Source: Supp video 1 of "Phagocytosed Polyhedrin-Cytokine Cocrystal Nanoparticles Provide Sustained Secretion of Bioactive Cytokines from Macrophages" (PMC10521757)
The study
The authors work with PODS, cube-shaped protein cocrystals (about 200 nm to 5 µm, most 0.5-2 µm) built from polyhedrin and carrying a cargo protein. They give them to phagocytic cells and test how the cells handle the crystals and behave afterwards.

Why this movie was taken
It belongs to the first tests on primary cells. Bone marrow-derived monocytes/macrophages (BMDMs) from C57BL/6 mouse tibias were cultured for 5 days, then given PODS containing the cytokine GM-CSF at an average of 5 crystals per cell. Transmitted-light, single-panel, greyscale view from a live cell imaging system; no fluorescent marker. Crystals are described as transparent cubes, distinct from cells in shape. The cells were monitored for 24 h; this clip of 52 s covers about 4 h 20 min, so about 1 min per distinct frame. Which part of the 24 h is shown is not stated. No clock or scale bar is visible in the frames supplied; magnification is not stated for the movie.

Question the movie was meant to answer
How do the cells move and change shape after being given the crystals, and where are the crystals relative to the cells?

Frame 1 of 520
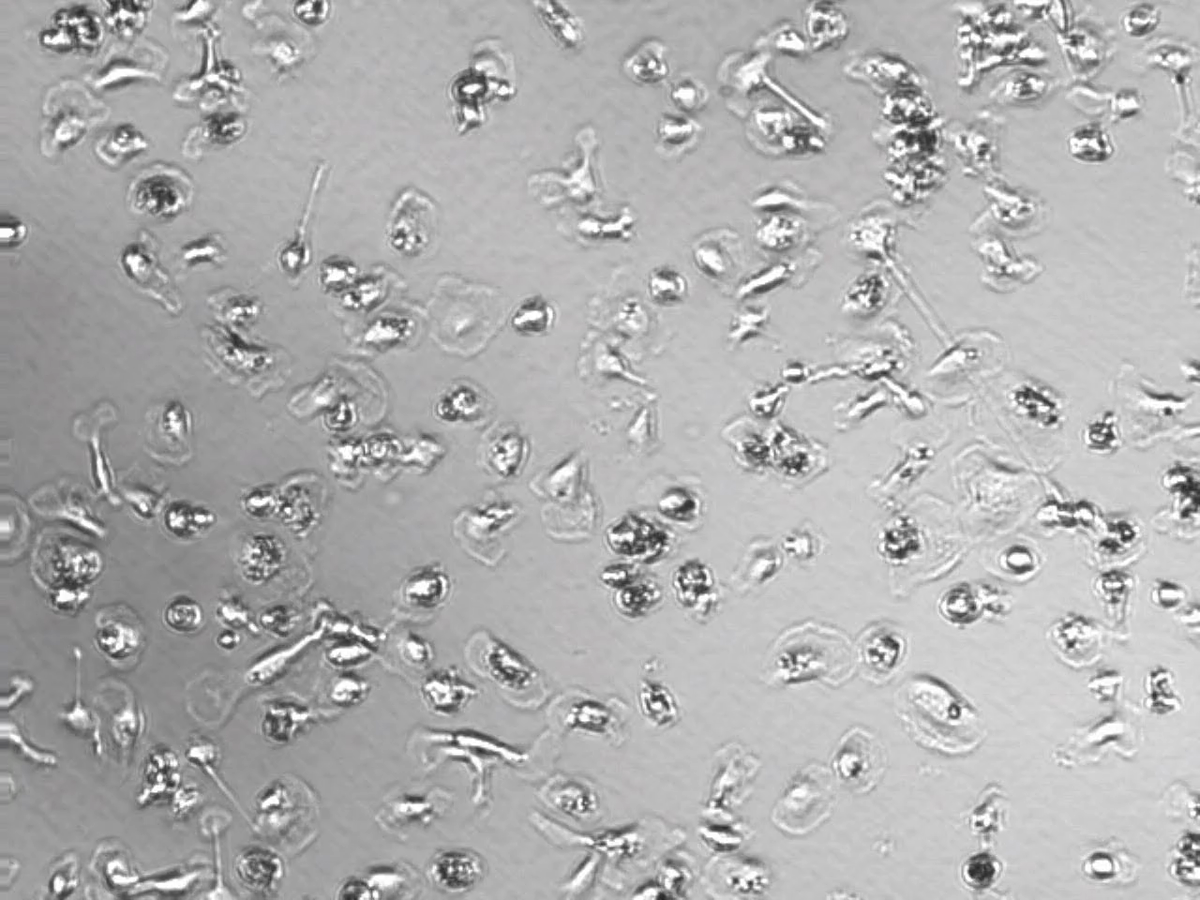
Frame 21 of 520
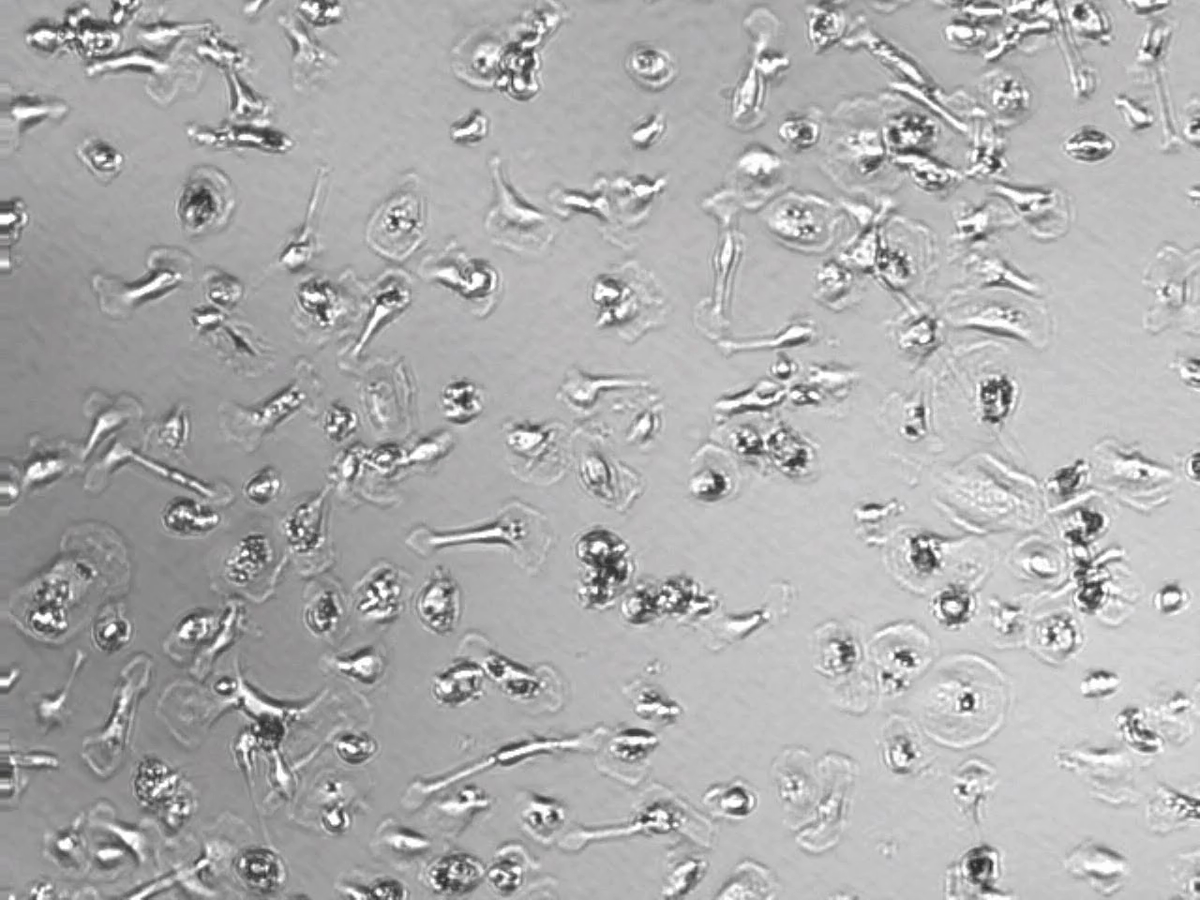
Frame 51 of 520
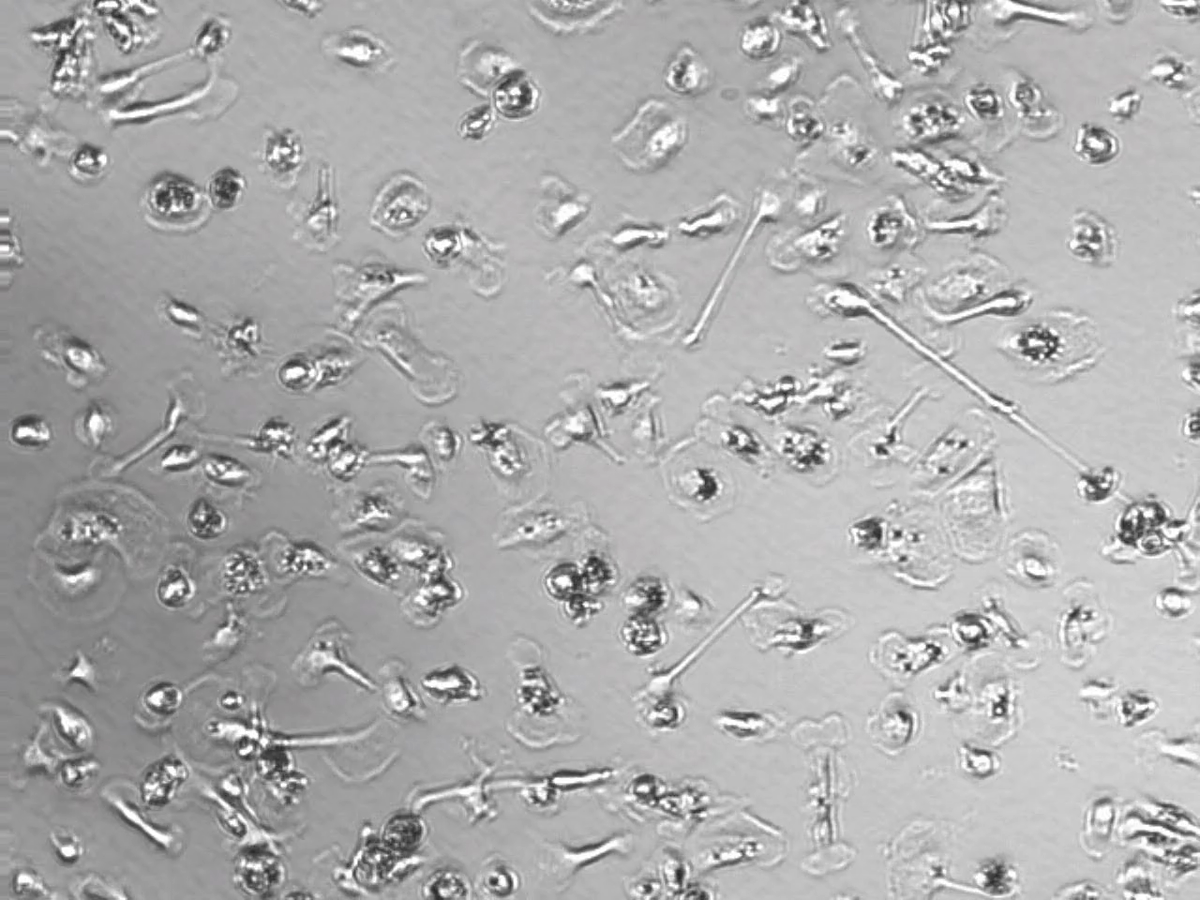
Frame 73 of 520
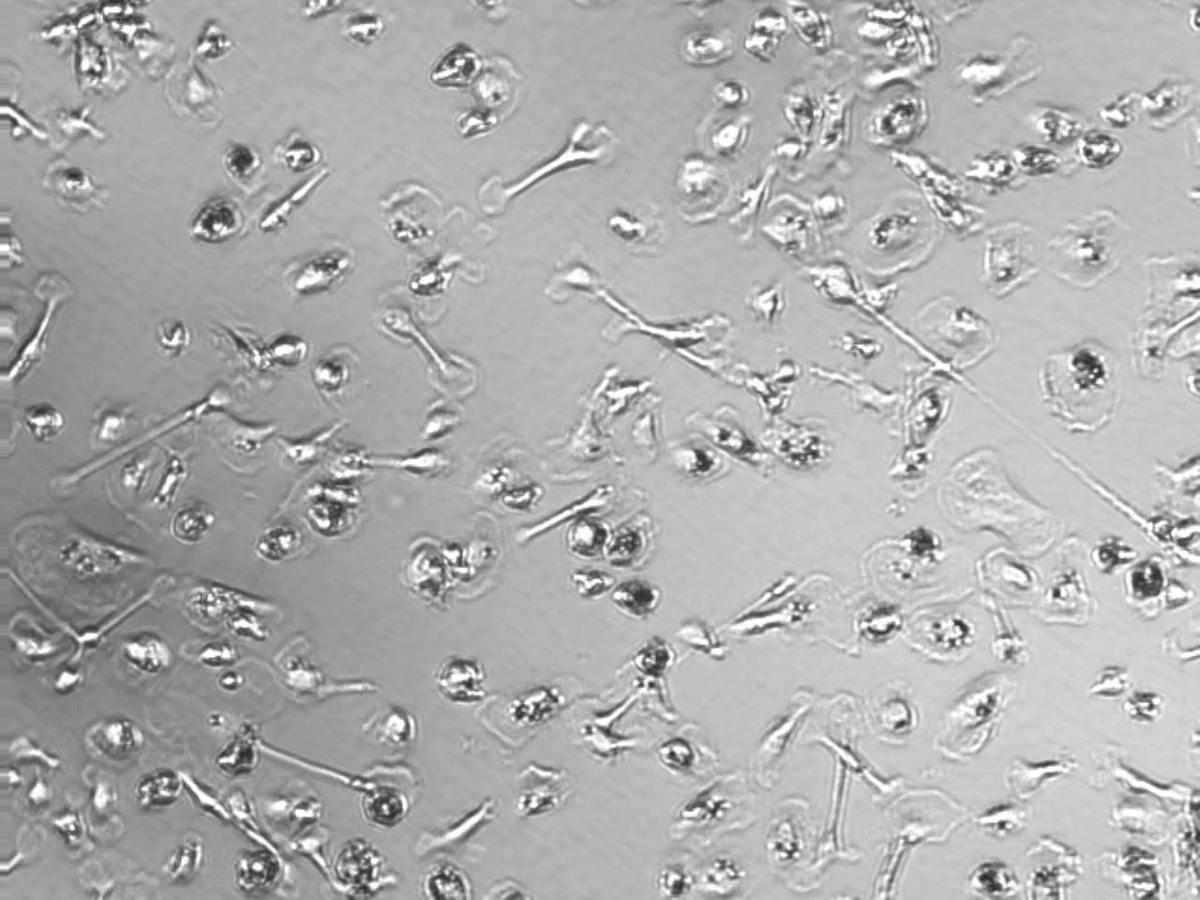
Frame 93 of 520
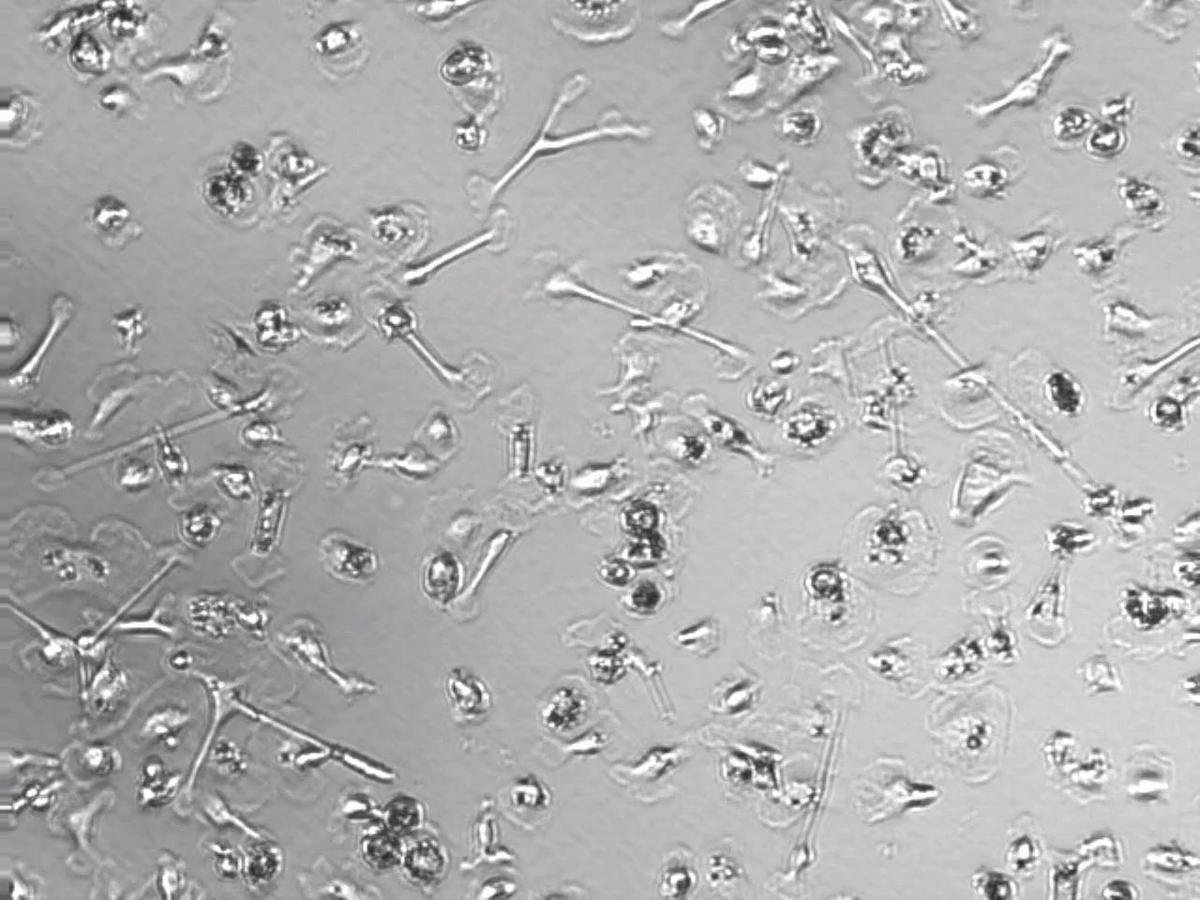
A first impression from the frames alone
The darkest, most granular cells seem to hold fixed territories for hours while paler neighbours come and go. Frames show a very dark cell near the same place at upper left and another at the bottom edge in almost every sampled frame. A granular macrophage also stays at the left of the close-up region for at least about frames 73-282, and the veiled one moves only about a cell diameter over about frames 267-519. They still change lamella shape, so protrusion and travel are uncoupled. Inference: a heavy particle load, local cytokine release or a more mature, more phagocytic subtype could suppress net displacement. At least one very dark cell does crawl away late, so this is a tendency. Identity between sampled frames is assumed.

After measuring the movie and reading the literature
Dark crystal-laden macrophages are not generally stuck
A few of the darkest, most granular macrophages stay near one place for hours, but so do some pale ones, and in this movie only 3 of the 20 darkest long-tracked cells fall in the slowest fifth, no more than chance would give.

Three tests the claim needs cannot be run: crystal counts per cell, a viability stain and an unloaded control. Darkness stands in for load. What can be asked is whether the named cells stay, and whether dark cells in this movie move less than pale ones.

Frames are distinct and steady. Of the three places named, one is truly fixed. The bottom-edge dark body stays within about a cell diameter in sampled frames, with no clear lamella of its own; alive or dying cannot be told. The upper-left dark cell is a single individual, linked in 516 of 520 frames with changing lamella, but it wanders about three cell diameters, close to ordinary pale-cell movement. On the right, the dark cell is not slow, and the veiled cell that remains is pale, the reverse of the proposal.

The tendency itself fails its count. Of the 20 darkest long tracks, 9 lie below the median of the rest, and 3 in the slowest fifth where 4 are expected; slow tracks split 25 to 25 between pale and dark halves. Two very dark cells travelled 347 and 419 px. Over 597 tracks, darkness explains almost nothing (rho -0.07 to -0.12). The same tracker scores a scratch on the dish as motionless, so it can detect immobility.

Some results lean the other way. Dark cells are slightly slower over 2 and 10 frames (p=0.042 and 0.025, uncorrected), with a similar lag-10 result for granularity. In the sister movie, 9 of the 10 darkest tracks are below the median, though only 2 are in the slowest fifth, and the difference is gone for the top 20 and for longer tracks; granular cells there move further. Several dark tracks pass through clusters and at least one switches to another cell, which weakens any real link.

The best reading, inferred rather than tested, is that dark cells are easy to find again in sparse stills and so appear resident. A small sessile tail of overloaded or dying cells remains possible; the paper shows apoptosis above 50 crystals.

The paper does not report load-dependent slowing. It finds no mobility difference between loaded and unloaded THP-1 macrophages; Figs 1-3 and Supp Figs 2, 3, 4 and 6 were opened. The nearest known work, PMC4819607, already shows immobile but protruding macrophages filled with indigestible material, including beads. PMC3792996 finds size-dependent effects. Nothing new is left.

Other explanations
1. Overloaded or dying cell (about 45% for the one bottom-edge body; not exclusive with the main explanation). For: compact, fixed, no clear lamella; the paper shows cells with >50 PODS undergoing apoptosis. Against: texture and outline keep changing, no blebbing burst seen; no viability stain, so untested.
2. Heavy load slows living macrophages (about 12% as a general effect in this movie; about 30% for only the most extreme cells). For: bead-laden macrophages are slow in PMC4819607; 9 of 10 darkest in movie 2 below the median. Against: 9 of 20 darkest here below the median (10 expected), no consistent rank relation in either movie, dark long-distance travellers.
3. Local GM-CSF release or a mature subtype (under 5%). No cytokine readout, marker or empty-PODS movie; untested.
4. Drift, repeated or spliced frames: no sign in a check.
5. Different cells replacing one another: excluded for the upper-left cell; unlikely but not excluded for the edge body.

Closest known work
Nearest: PMC4819607 (opened, passages). Macrophages with lysosomal storage are enlarged and immotile (36 vs 131 um in 13 h) yet keep extending pseudopods; inert-bead-laden macrophages and particle-filled smokers' alveolar macrophages also migrate poorly. Same idea as the proposed finding; differs in zebrafish and human alveolar cells and in showing the effect. Nothing is left as new here, because the population trend is absent and the mechanism is known.
PMC3792996 (opened, passages): tracked RAW 264.7 cells; 30-50 nm particles depress movement, 100-500 nm do not significantly; grouped by particle size, not per-cell load.
PMC11687909 (not opened, listing only): BMDM motility and morphology heterogeneity.
Source PMC10521757 (opened): no group-level mobility effect.

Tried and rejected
Drift and duplicate frames. Persistent-darkness map: also picks out static marks, so not usable alone. First displacement test, rho -0.06 (significant at lag 10 only) to -0.01. High-pass granularity instead of darkness: -0.04 to -0.13 in main, significant at lag 10 (p=0.002), opposite sign in movie 2. Isolation and edge filters with track bootstrap: no slowing at longer lags. Longest-track subsets: none significant in main, post-hoc slow tail in movie 2. Counts and filmstrips of the 20 darkest and 16 slowest tracks. Positive control: the tracker recovers the scratch at 0.0 px and the fixed body at 6.3 px. One script failed, rerun as a check. Not possible: crystal counts, viability, unloaded control.

